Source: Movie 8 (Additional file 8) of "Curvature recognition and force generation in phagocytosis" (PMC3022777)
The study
The authors feed living budded yeast to Dictyostelium discoideum cells and film how the cells handle a particle made of two rounded lobes (mother cell and bud) joined by a concave neck. The yeast are a Saccharomyces cerevisiae mutant arrested in budding. Fluorescently tagged proteins are followed at the phagocytic cup, the circular extension of the cell that surrounds a particle.

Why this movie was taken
It is part of a survey of myosins as candidate motors for force generation at the cup. A Dictyostelium cell (AX2-214 background) expresses GFP-MyoB (green), a single-headed, membrane-binding myosin-I, and mRFP-ArpC1 (red), a subunit of the Arp2/3 complex, which nucleates branched actin; overlap looks yellow. Live confocal fluorescence, one merged panel, with cells under a thin agarose layer. The stated frame interval is 1 s; no clock is visible in the supplied frames, and it is uncertain whether the file keeps every recorded frame. Scale bar 10 µm.

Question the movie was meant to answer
Where are MyoB and the Arp2/3 complex located while a cell interacts with a budded yeast, and does their distribution change over the course of the encounter?

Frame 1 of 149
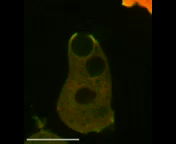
A Dictyostelium cell takes up a particle by extending a circular cup around it. Surface contact triggers the Arp2/3 complex to nucleate branched actin that pushes the rim forward, and class I myosins, which link membrane to actin, may help draw the membrane along or close the cup. A budded yeast complicates this: after passing the widest part of one lobe, the rim must narrow into the concave neck, then widen again over the second lobe or close and release. GFP-MyoB and mRFP-ArpC1 show whether this motor works alongside actin nucleation and whether either moves during the encounter.

Uptake is already well advanced. The cup has passed the equator of a roughly 4 µm lobe and curves inward, leaving an opening of just over 2 µm. MyoB and ArpC1 are concentrated together in both cut edges of the rim, with MyoB seeming to extend slightly farther toward the tip, while the cup base has little of either. Force generation is therefore probably focused at the advancing edge. The rim may be at the yeast's neck, since an unlabelled outer lobe would be invisible here. The rounded body beside the cup, which has the same faint inner signal as the lobe, is probably yeast too, either the other lobe or an earlier meal. The deeper compartment excludes both proteins more evenly and is probably the nucleus. A small MyoB-rich patch also marks the cortex at the opposite end.

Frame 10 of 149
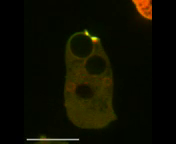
The rim has joined over the lobe in this plane, and its machinery has been redeployed. The two edges met after about 3 s, and MyoB and ArpC1 briefly capped the far side. The cap then cleared in order, from the lobe's outer flank toward the shoulder beside it, leaving only a thin MyoB-containing outline around the enclosed lobe. The coat therefore follows the moving rim and does not persist on membrane already wrapped round the yeast. The joining also weakens my suggestion that the rim sat at the yeast's neck, unless the neck lies out of plane.

Both proteins built up strongly at the shoulder as the cap cleared, with a smaller focus at a new spike on the lobe's surface, where the retreating edge of the cap stopped. The notch between them may be a new cup starting on an unseen lobe or particle, or simply a protrusion. At the shoulder, MyoB lies at the membrane and ArpC1 extends deeper, as expected for a membrane-bound motor over an actin network, though channel offset could contribute. The patch at the opposite end has faded. ArpC1-rich rings without obvious MyoB, probably endosomes, move inside the cell throughout.

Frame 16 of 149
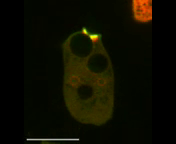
The cell keeps driving actin assembly at the same two sites instead of dispersing it as it did over the enclosed lobe. The shoulder focus enlarges modestly into a wedge about 1.5 µm across, and the spike keeps its focus. MyoB and ArpC1 build up together, so whatever recruits them is still active here. A thin, faintly labelled bridge joins the foci across a flat or hollowed surface, while a weakly labelled horn grows at the shoulder's outer corner. This makes a chance protrusion less likely: the foci could be a rim held against the yeast's neck or an unseen second lobe, though no particle can be seen there.

In both foci MyoB remains outermost and ArpC1 lies deeper, but the displacement has a similar direction in each, so channel offset remains possible.

Elsewhere, the MyoB outline of the lobe fades further as cytoplasm fills in beside it. The pointed projection at the opposite end retracts, and the ArpC1-rich rings move inward, remaining intact.

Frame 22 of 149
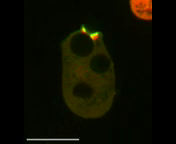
The cell turns the two actin sites into diverging projections while keeping their inner sides anchored beside the enclosed lobe. The spike lengthens by roughly half a micrometre and stands more upright, with MyoB reaching into its tip and ArpC1 strongest at its base. The shoulder's corner rises into a blunt lobe, and MyoB follows its sloping surface with ArpC1 beneath. This better fits MyoB tracking the membrane over a branched actin network, though the offset still points the same way in both. The hollow between them deepens while the enclosed lobe barely moves, as expected if membrane flares from a neck over an unseen bud, but an empty protrusion remains possible.

The opposite end rounds and retracts by over 1 µm, probably through cortical contraction. The ArpC1 rings fade one after the other, the inward-moving one last, by coat disassembly or by leaving focus. The deepest dark compartment, probably the nucleus, broadens from round to oval, which a soft nucleus can do by turning or by being pushed as the cell shortens.

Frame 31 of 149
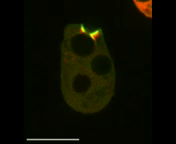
The cell now shapes the two actin sites into the opposing walls of a second cup. Spike and shoulder curve around a smooth, particle-sized hollow about 3.5 µm wide at the tips, their bases only about 1 µm apart. This strengthens the case for an unseen bud held at its neck, as does a new arm of the shoulder focus running down the enclosed lobe. The labelled bridge between the bases still allows a separate particle. MyoB lines the inner face of both walls, with ArpC1 behind it on opposite sides, so channel offset alone no longer explains their separation. The same order is known from other Dictyostelium cups, where MyoB is enriched close to the membrane at the cup's border and the Arp2/3 complex fills the actin layer [PMC2851664].

In the last two seconds, a rounded bulge pushes out over 1 µm behind the spike without MyoB or ArpC1 enrichment. This is probably a pressure-driven bleb, perhaps helped by the opposite end's further retraction of about 1 µm.

An ArpC1 ring reappears and travels outward, so its earlier fading may have been loss of focus. The deepest compartment alternates between irregular and round without emptying, as a nucleus turning in the cytoplasm would.

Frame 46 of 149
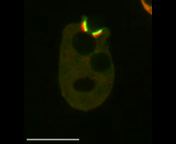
The cell extends the second cup unevenly: the wall built from the spike rises by about 1.5 µm, while the opposing shoulder advances little along the hollow. MyoB spreads into a continuous band about 2 µm long on the wall's inner face, and ArpC1 thickens behind it, so actin nucleation probably supports the membrane facing the hollow. Their bases separate only slightly, from about 1 to 1.4 µm, and the bridge between them dims. This favours a rim held at the neck of one budded yeast over a separate particle, although the bud remains unseen.

The tips now outrun this machinery. The wall ends in a weakly labelled knob, and late in the interval the shoulder swells into a rounded lobe about 1 µm across without a MyoB or ArpC1 coat. Cytoplasmic pressure probably drives this swelling, as in a bleb. The focus's arm along the enclosed lobe shortens, leaving most of the shoulder's MyoB facing the hollow.

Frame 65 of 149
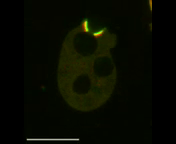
The cell holds the second cup in place and does not advance it, although the cup's actin machinery stays assembled. Both walls keep bands of MyoB roughly 2 µm long along the hollow, with ArpC1 behind them, and their bases remain about 1.4 µm apart. Measured against the cytoplasm, which is bleaching, ArpC1 stays nearly constant in the spike wall; in the shoulder it rises briefly, then falls back, and the band there becomes slimmer and more smoothly curved. Arp2/3 recruitment is therefore sustained while the rim stands still. A rim stalled at the neck of an unseen bud fits this well.

The knob on the spike wall withdraws by about 0.7 µm, and the bulge behind it smooths into a slope. The shoulder's swelling also flattens, then in the last two seconds a new bulge over 1 µm deep bursts from its outer flank without either coat, again resembling a bleb. Pressure thus reshapes the unsupported cortex but not the hollow's lined face. The neighbouring rounded body moves about 0.6 µm away from the enclosed lobe, making it unlikely to be the same yeast's other lobe.

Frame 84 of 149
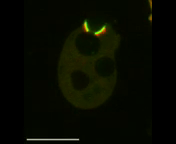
The cell resumes slow growth of the cup's lagging wall. The shoulder band steepens along the hollow and its end rises by roughly 0.5 µm, while the spike wall keeps about the same height. ArpC1 thickens into a clumpy layer behind MyoB in the shoulder and covers about half as much area again relative to the cytoplasm, while in the spike wall it hardly changes. Nucleation is therefore renewed locally at the lagging wall, and bleaching cannot explain the gain. MyoB still lines the hollow on both walls, and their bases stay about 1.4 µm apart. The cup therefore lengthens from an anchored neck, as expected if it follows an unseen bud.

The flank bulge swells into a broad lobe, tapers into a projection well over 1 µm long, thins to a ragged strand and is mostly withdrawn by the end. Neither protein accumulates there, so pressure probably drives its expansion and cortical contraction its retrieval, while only the hollow's lined wall makes lasting progress.

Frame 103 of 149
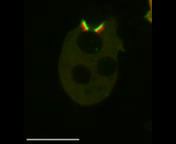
The cell keeps the cup anchored but makes little progress along the hollow. MyoB still lines both walls with ArpC1 behind it, the bases stay just over 1 µm apart and the spike wall keeps its length. The shoulder band shortens slightly, so the growth I described there did not last. ArpC1 remains thick in both walls, so Arp2/3 recruitment alone does not guarantee advance.

The enclosed lobe and rim seem to swing together by roughly 10–15°, as does a small spot within the lobe. Shared rotation supports one rigid budded yeast gripped at its neck, with the bud still unseen. The walls also straighten and splay a little, perhaps as the cell adjusts to that turn.

Behind the shoulder band, uncoated cytoplasm rises by over 1 µm. The flank smooths, then rapidly throws out a ragged projection that narrows to a point, again without either protein. The opposite end retracts by about 0.8 µm, so contraction there may help drive cytoplasm into these swellings.

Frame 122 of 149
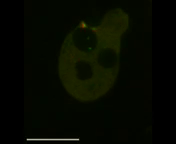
The cell is dismantling the second cup's actin machinery and committing its cytoplasm elsewhere. MyoB and ArpC1 shrink together within each wall, but the shoulder leads: it loses about half its ArpC1 in the first few seconds, the spike wall only about 15 s into the interval. By the end a focus about 1 µm across remains in the spike wall and a faint remnant at the shoulder's base. Loss is gradual, then faster over the last six seconds; the still-bright spots inside the enclosed lobe argue against bleaching or defocus as the main cause. The last signal lies near the two bases, still just over 1 µm apart, so the concave neck of an unseen bud may retain the machinery longest. Midway, both foci fork toward the enclosed lobe, as expected for actin wedged into such a neck.

Meanwhile the uncoated shoulder swells into a lobe about 5 µm wide and the opposite end retracts by about 0.8 µm, so pressure-driven flow probably feeds the swelling. In the last six seconds the yeast lobe and the spike shift together by over 1 µm, and the neighbouring body and nucleus also move forward, so the cell's contents are being displaced while the spike still grips the yeast. Advance over the bud seems to be failing, though the swollen lobe's inner edge still curves around the hollow, so release is not yet shown.

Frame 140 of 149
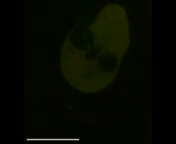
The cell abandons its attempt to enclose the presumed bud and repolarises toward the swollen lobe. Within about nine seconds the cup loses its machinery: the shoulder remnant goes first, then the spike focus, where MyoB fades before the last ArpC1, suggesting that the motor detaches before the actin network is fully dismantled. The spike vanishes, and the hollow's curved wall flattens into a slope.

As the cup loses both proteins, a MyoB-rich arc with some ArpC1 forms at the lobe's tip. An unlabelled space opens behind it, shrinks and disappears within about seven seconds; this could be a brief macropinocytic fold or a bleb gap filling. The uncoated swelling thus becomes an active front, at least briefly, before rounding up again.

The rim slides back over the yeast as its machinery goes. The uncovered part of the lobe's outline widens from about 1 µm to about 4 µm, nearly the lobe's full width, within some 14 s and then stays there. Release is therefore beginning, although the lobe remains embedded by more than half its outline. The rear retracts almost 2 µm, and the probable nucleus is squeezed between the lobe and the neighbouring body as the cytoplasm flows forward.

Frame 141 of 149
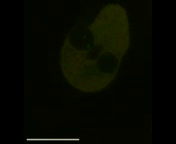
The cell pauses between two programmes: it has dispersed the cup machinery but has not yet built a lasting new front. Over this single step, about 1 s if every recorded frame was kept, the outline and the yeast lobe's position barely change. MyoB and ArpC1 remain spread through the cytoplasm, with no cortical focus at the old cup site or the swollen lobe's tip, so the arc seen there earlier was transient. With no local recruitment visible, the swollen lobe probably keeps its shape through pressure and cortical tension rather than active Arp2/3-driven protrusion.

The yeast lobe still sits in a notch, bordered by cytoplasm along nearly two thirds of its outline. A faint haze along its outer side, stronger in the MyoB channel, could be a thin or out-of-focus cell cover or the bud's own weak fluorescence, so how far the lobe is exposed remains uncertain. The squeezed compartment between lobe and neighbouring body is dark in both channels and is most likely the nucleus. The dimmer patch beside the neighbouring body lacks ArpC1 more than MyoB, so it is more likely a cluster of vesicles, but neither is marked.

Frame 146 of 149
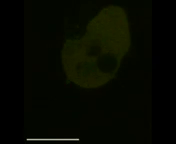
The cell now ejects the yeast lobe it had held since the start. The lobe shifts by only about 0.1 µm per frame at first, then about 0.8 µm in one step and over 1 µm in the next. Two spots inside it move outward together, so the yeast itself is leaving. Cytoplasm fills the deep notch, leaving a shallow dent, though remaining contact cannot be excluded.

Neither MyoB nor ArpC1 concentrates at this surface, so a local burst of actin assembly does not appear to expel the yeast. The opening was already almost as wide as the lobe before the jump. The slow start and fast finish therefore suggest that the rim slips past the lobe's widest part and cortical tension squeezes it out. The rear's retraction of about 0.6 µm may contribute. The squeezed nucleus loses its elongated shape, as expected once the yeast stops pressing on it.

This corrects my early reading of closure: the lobe was probably never in a sealed phagosome, and the cup stayed open at the neck. In a companion movie of the same two markers, a yeast carcass leaving a digestive compartment gathers a bright coat of both proteins first; the bare exit here fits release from an open cup better.

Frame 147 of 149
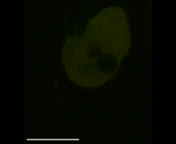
The cell finishes expelling the yeast lobe with a fast movement that now stops. The spot inside the yeast stays within about 0.2 µm of its last position, while the cell edge beneath fills the shallow dent by only about 0.3 µm. The elastic squeeze is therefore probably spent once the lobe's widest part has cleared the rim. The yeast stays beside the dent instead of drifting off, which could reflect residual adhesion or confinement under the agarose.

MyoB and ArpC1 remain cytoplasmic, with no focus at the dent or the swollen lobe, so this brief contact does not restart a cup. The probable nucleus keeps its compact outline now that the yeast no longer presses on it.

A small patch that touched the rear flank is replaced by a similar speck over 2 µm away. Similar specks have come and gone around the cell at other times, so it is probably a loose drifting particle and not a fragment of the cell.

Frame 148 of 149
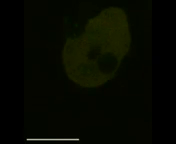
The cell and the expelled yeast settle side by side, so expulsion has ended, at least over this step. The two spots inside the yeast hold position to within about 0.2 µm, and the dent beneath it keeps nearly the same depth. This fits an elastic squeeze that is already spent, with residual adhesion or agarose confinement keeping the yeast close.

The cell makes no new cup in this plane: MyoB and ArpC1 remain spread through the cytoplasm, without a focus at the dent or the swollen lobe. A faint ArpC1-rich patch beneath the dent is barely above the noise and lies inside the cell, so I would not read it as renewed nucleation. The lobe's tip draws back by about 0.3 µm and a slight corner forms on its yeast-facing flank, probably minor cortical relaxation. The probable nucleus keeps the same shape and place, so nothing presses on it any longer.

The speck near the rear is gone, as expected of a loose particle drifting through the focal plane.

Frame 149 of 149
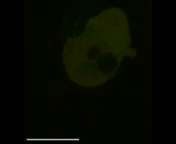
The cell pushes out a new blunt projection on the flank facing away from the yeast, probably a pressure-driven bleb. In one step, about 1 s if no frames were dropped, uncoated cytoplasm extends about 1.6 µm just beyond the neighbouring rounded body, where the swollen lobe meets the cell body. Neither MyoB nor ArpC1 is enriched there, which argues against a new cup or a strongly Arp2/3-driven front. A rapid protrusion entering the focal plane is also possible.

The yeast's spots, the dent, the rounded body and the lobe's tip barely move, so the cell has not re-engaged its meal by the end. The bleb shows that enough pressure remains to breach weak cortex, even though the expulsion squeeze is spent.

Over the movie, MyoB and ArpC1 share the cup, with MyoB nearer the membrane and ArpC1 behind it. Both persist during stalling and leave before the yeast escapes, so their presence follows engagement with the particle but does not guarantee uptake.

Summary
A phagocytic cup advances when the Arp2/3 complex nucleates branched actin beneath the membrane. MyoB, which binds both membrane and actin, could couple the two. Times assume 1 s per frame.

At 0 s the rim, carrying both proteins, already narrowed over one yeast lobe. Its edges met in this plane after about 3 s, and by 9 s the coat had cleared from the lobe toward two sites. By 30 s these formed the walls of a second cup around an unlabelled hollow, probably the yeast's other lobe, with their bases at the neck. The walls lengthened until about 45 s, then largely stalled with their machinery in place, apart from a temporary gain at the shoulder between about 65 and 97 s. The machinery then shrank, first at the shoulder and later in the spike wall, and was gone by roughly 128 s, while cytoplasm swelled into an uncoated lobe beside the cup. From about 121 to 135 s the opening over the yeast widened from 1 to 4 µm. The yeast then left in two fast steps between 143 and 145 s, probably pushed by cortical tension once the rim lost its grip. An uncoated, bleb-like projection appeared at 148 s.

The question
The movie answers this partly. Localisation and change are clear: MyoB and ArpC1 occupy the rim together (frame 1), concentrate in both walls of the second cup (frames 31 to 103), and are cytoplasmic before and after expulsion (frames 141 and 149). MyoB lines the hollow's face with ArpC1 behind it. The layers mirror each other across the cup, so a simple channel shift cannot explain them, and the same order is reported in other Dictyostelium cups [PMC2851664].

The relation to yeast shape is less certain. The yeast is unlabelled, so the neck and second lobe are inferred from the anchored bases and shared rotation. One plane also hides the rest of the rim. Localisation does not show that MyoB generates force.

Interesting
1. The cup stalled for about a minute with both proteins present. Assembly may be balanced by resistance at the widening lobe, or may turn over without productive pushing; in Dictyostelium actin waves, actin and MyoB exchange within seconds [PMC2851664]. The stall is clear, its cause a guess. Photobleaching recovery of actin and ArpC1, with a labelled yeast wall and three-dimensional imaging, would test this.

2. Expulsion followed loss of the cup machinery, with no focus at the yeast's surface. In the companion exocytosis movie, both proteins coat the yeast before it leaves, so this looks like release from an open cup. Passive squeezing is moderately likely. Another companion movie shows myosin II along the side of a retracting cup; imaging it here, and comparing release in myosin II-null cells or after acute Arp2/3 inhibition, would separate tension from lost grip.

3. Uncoated swellings grew beside the cup, and the largest expanded as the cup failed. Pressure-driven protrusion may compete with uptake, or simply follow its failure; one cell cannot decide. Cortical actin and membrane markers would identify blebs, and varying agarose compression would test whether pressure promotes release.

